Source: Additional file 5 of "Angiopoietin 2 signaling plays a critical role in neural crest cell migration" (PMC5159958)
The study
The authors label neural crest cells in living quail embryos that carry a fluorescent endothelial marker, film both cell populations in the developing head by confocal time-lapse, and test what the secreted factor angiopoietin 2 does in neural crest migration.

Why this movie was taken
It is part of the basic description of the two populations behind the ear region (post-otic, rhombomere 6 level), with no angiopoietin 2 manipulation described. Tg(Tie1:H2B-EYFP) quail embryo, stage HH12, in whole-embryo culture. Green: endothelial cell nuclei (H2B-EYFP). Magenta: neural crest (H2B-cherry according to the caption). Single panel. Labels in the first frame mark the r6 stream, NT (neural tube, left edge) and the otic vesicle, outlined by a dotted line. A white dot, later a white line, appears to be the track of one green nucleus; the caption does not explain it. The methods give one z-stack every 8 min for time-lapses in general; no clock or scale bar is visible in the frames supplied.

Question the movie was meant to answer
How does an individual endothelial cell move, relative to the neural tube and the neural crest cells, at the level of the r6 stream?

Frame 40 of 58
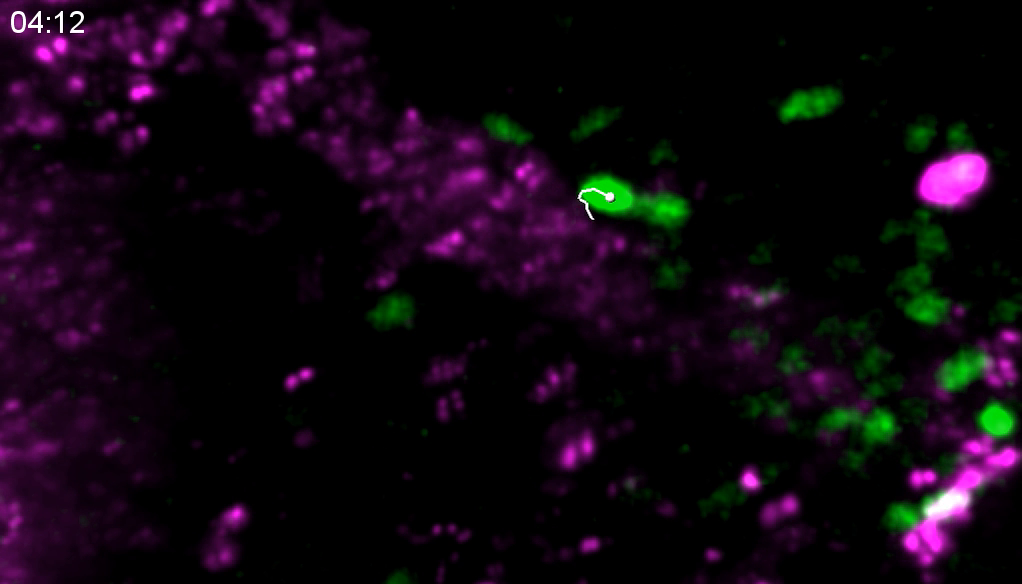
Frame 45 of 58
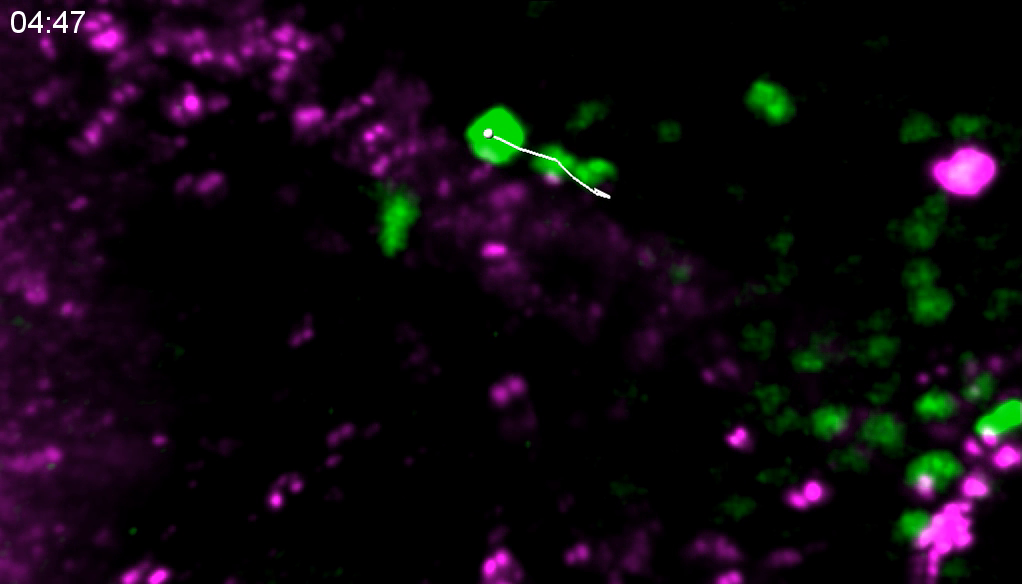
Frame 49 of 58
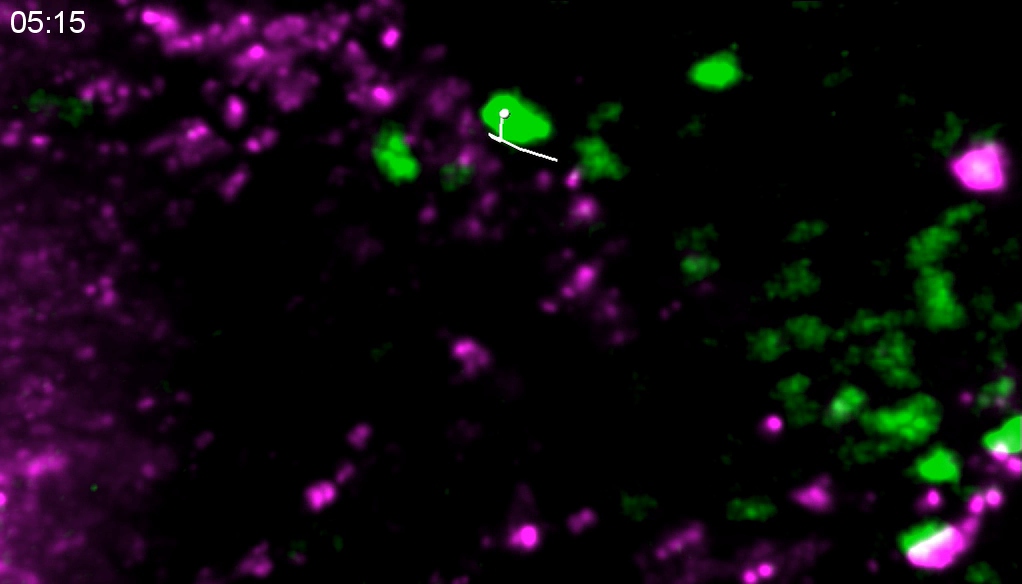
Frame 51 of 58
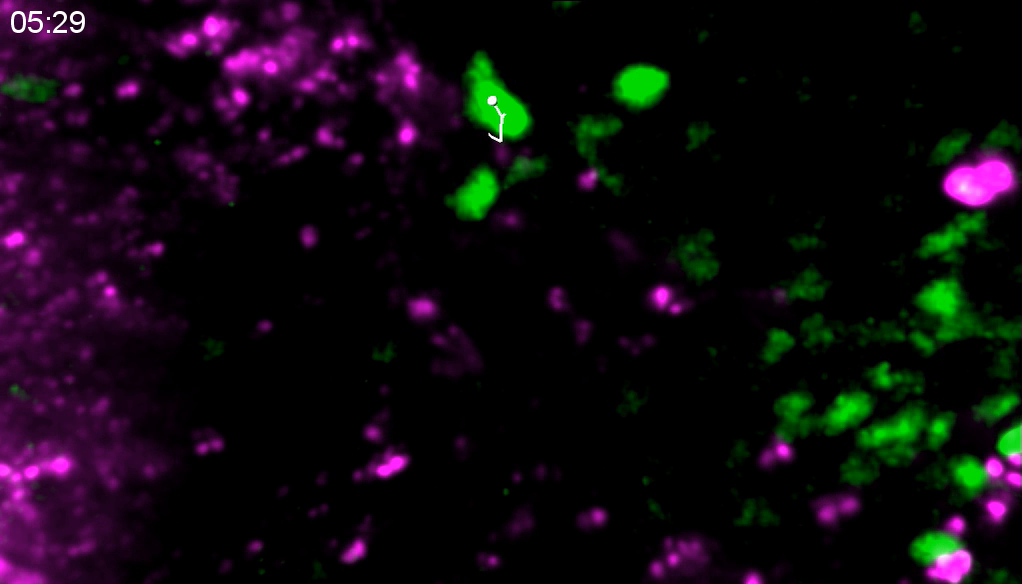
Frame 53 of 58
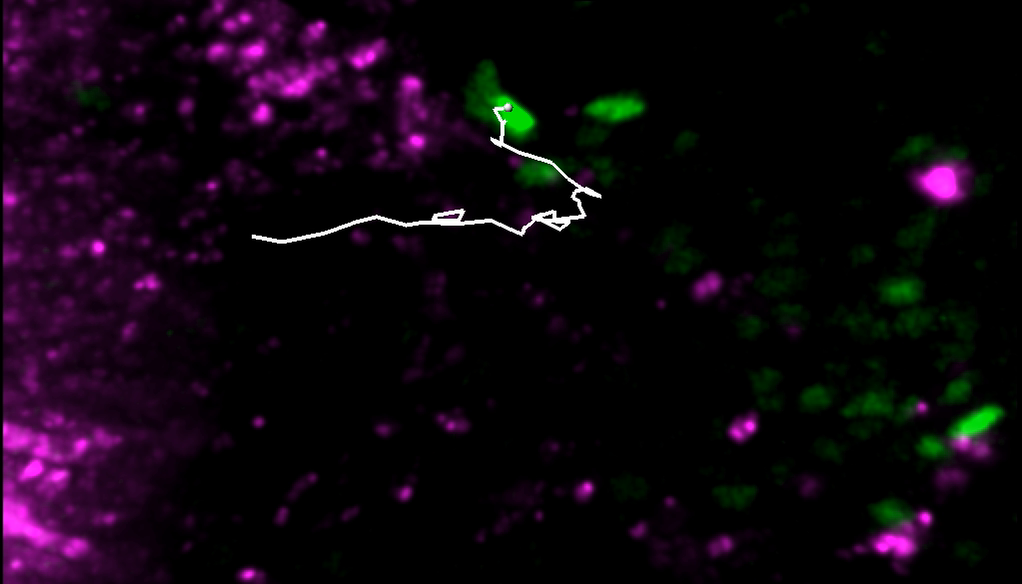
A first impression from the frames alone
Scattered distal endothelial nuclei become a persistent chain across the stream's path, then a mesh-like pattern with open gaps. Seen: until about 3:02 the distal endothelial nuclei are mostly separate. From about 3:58 several line up in a chain directed toward the ear, crossing the axis of the stream, and the chain persists in most frames to 5:22. By 5:08-5:29 further rows and arcs leave dark gaps between them. Little stream crest signal is seen past this zone late in the movie. Established: isolated angioblasts elsewhere assemble into cords and a primitive plexus. Inference: the movie may catch that transition where the r6 crest would arrive. The chain could act as a border, a substrate, or neither. The late rise in signal may exaggerate the pattern.

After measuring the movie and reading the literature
Vessel cells behind ear tighten into short file
In one film of one quail embryo, a single loose column of blood-vessel cell nuclei behind the developing ear looks narrower and more file-like over about an hour, but without depth information this cannot be called vessel assembly, and neither a mesh nor a barrier to neural crest cells is shown.

What cannot be settled comes first. The film is a projection with green nuclei only, so the two tests that vessel assembly needs, shared depth and contact between cells, cannot be run. The count is one file, of three or four nuclei, in one embryo.

Early vessels form when scattered endothelial cells gather into cords and networks. The first reader thought this film catches that step ahead of the post-otic neural crest. A short file pointing toward the ear is visible from frame 38 to 51. Its bright top end coincides with a magenta cell and is not counted. The file is not new at frame 38: green signal occupies the same column from about frames 12-18 and drifts earward with the field.

Its shape does change. Sideways spread falls from 24.4 to 15.5 pixels between frames 24-30 and 36-46, in nine of nine measurement settings though by differing amounts. The magenta mask does not explain it, because the unmasked lower half narrows too. Several results count against reading much into this. The upper half narrows irregularly, the file widens again late, signal rises 27% between the two periods, and four of 129 overlapping control boxes narrow as much. Only five weakly overlapping controls were available, none as narrow, and the site was picked after it was noticed.

Alignment tests on nuclei were mostly at chance, but they also missed a visible chain in another movie, so they decide nothing. The mesh is not established: gaps can be seen late, without clustering, while more green becomes detectable.

The border idea has no support. Crest cells are already at this level early, and crest signal later fades inside the stream too, while the neural tube brightens. That suggests depth, focus, gain or label changes, or crest moving on. No stream cell was tracked to the file, so turning was not tested.

By eye, a file gathers in one of three other r6 movies and in both r4 movies opened. The paper describes r4 files (Fig. 2; text) and a knockdown plexus. It uses this movie for the reversing cell only. The nearest work, in the same quail line, describes networks and chains of three to five endothelial cells. What is new is only the location.

Ordinary assembly from an existing column is the best inference, at about even odds; changed depth or brightness is close behind. Raw z-stacks with a membrane or lumen label would decide.

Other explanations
1. A pre-existing file or plexus changing in focus, depth or reporter level (about 35%). For: early column signal; distal magenta falls 52 to 6 and stream magenta 29 to 3 while neural-tube magenta rises 39 to 81; green fine texture/mean 0.07 to 0.08-0.18. Against: signal rises only 4% from frame 28 to 36 as spread falls. A change of depth alone could still alter shape.
2. Chance overlap of nuclei at different depths (about 15%). For: alignment tests mostly at chance; 4 of 129 overlapping control boxes narrow as much. Against: the file stays visible for frames 38-51, and the alignment test lacks power.
3. Divisions adding nuclei in line. Two groups become 3-4 lumps; no mitosis was identified, 0 confirmed. Compatible with the best explanation.
4. A border for crest (under 5%). Against: bright crest cells are already at this distal level in early frames, one bright magenta body stands at the upper end from frame 31 to 51, and crest signal is lost in the stream too. The automatic track in a check cannot prove that this is the cell seen in frame 5, because two magenta bodies are near each other in frame 22. No stream crest cell was tracked to the file (0 tested), so turning is untested.

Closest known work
Nearest: PMC2939056 (opened), same Tie1:H2B-EYFP quail: scattered endothelial nuclei build a reticular network, with moving chains of 3-5 cells and tissue drift; differs in place (beside somites and lateral plate) and has no crest label. PMC5159958 (source, opened): single-file chains at r4 and plexus after Ang2 knockdown; differs in axial level. PMC9465086 (review, opened): shared paths and r6 collisions; no distal r6 file in the passages read. PMC4133721 (not opened, abstract): mouse endothelium needed for crest morphogenesis. Left as new: only the place, one file distal to the r6 crest in one embryo.

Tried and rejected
Clustering and longest-chain tests: no clustering, chain mostly at chance; positive controls show low power. Persistent tracked chains: P 0.08, another line. Mask artefact as the cause of narrowing: rejected for the lower half. Narrowing as a site-specific significant event: not established, 4 of 129 overlapping boxes match it and the site was chosen afterwards. Bright top element as an endothelial nucleus: rejected. My earlier claim that one magenta cell was followed from frame 5 to 38 is withdrawn. Micrometres: not used, no scale bar in this movie. Frames 1-3 are near-identical and 53-58 a dimmed still; excluded.

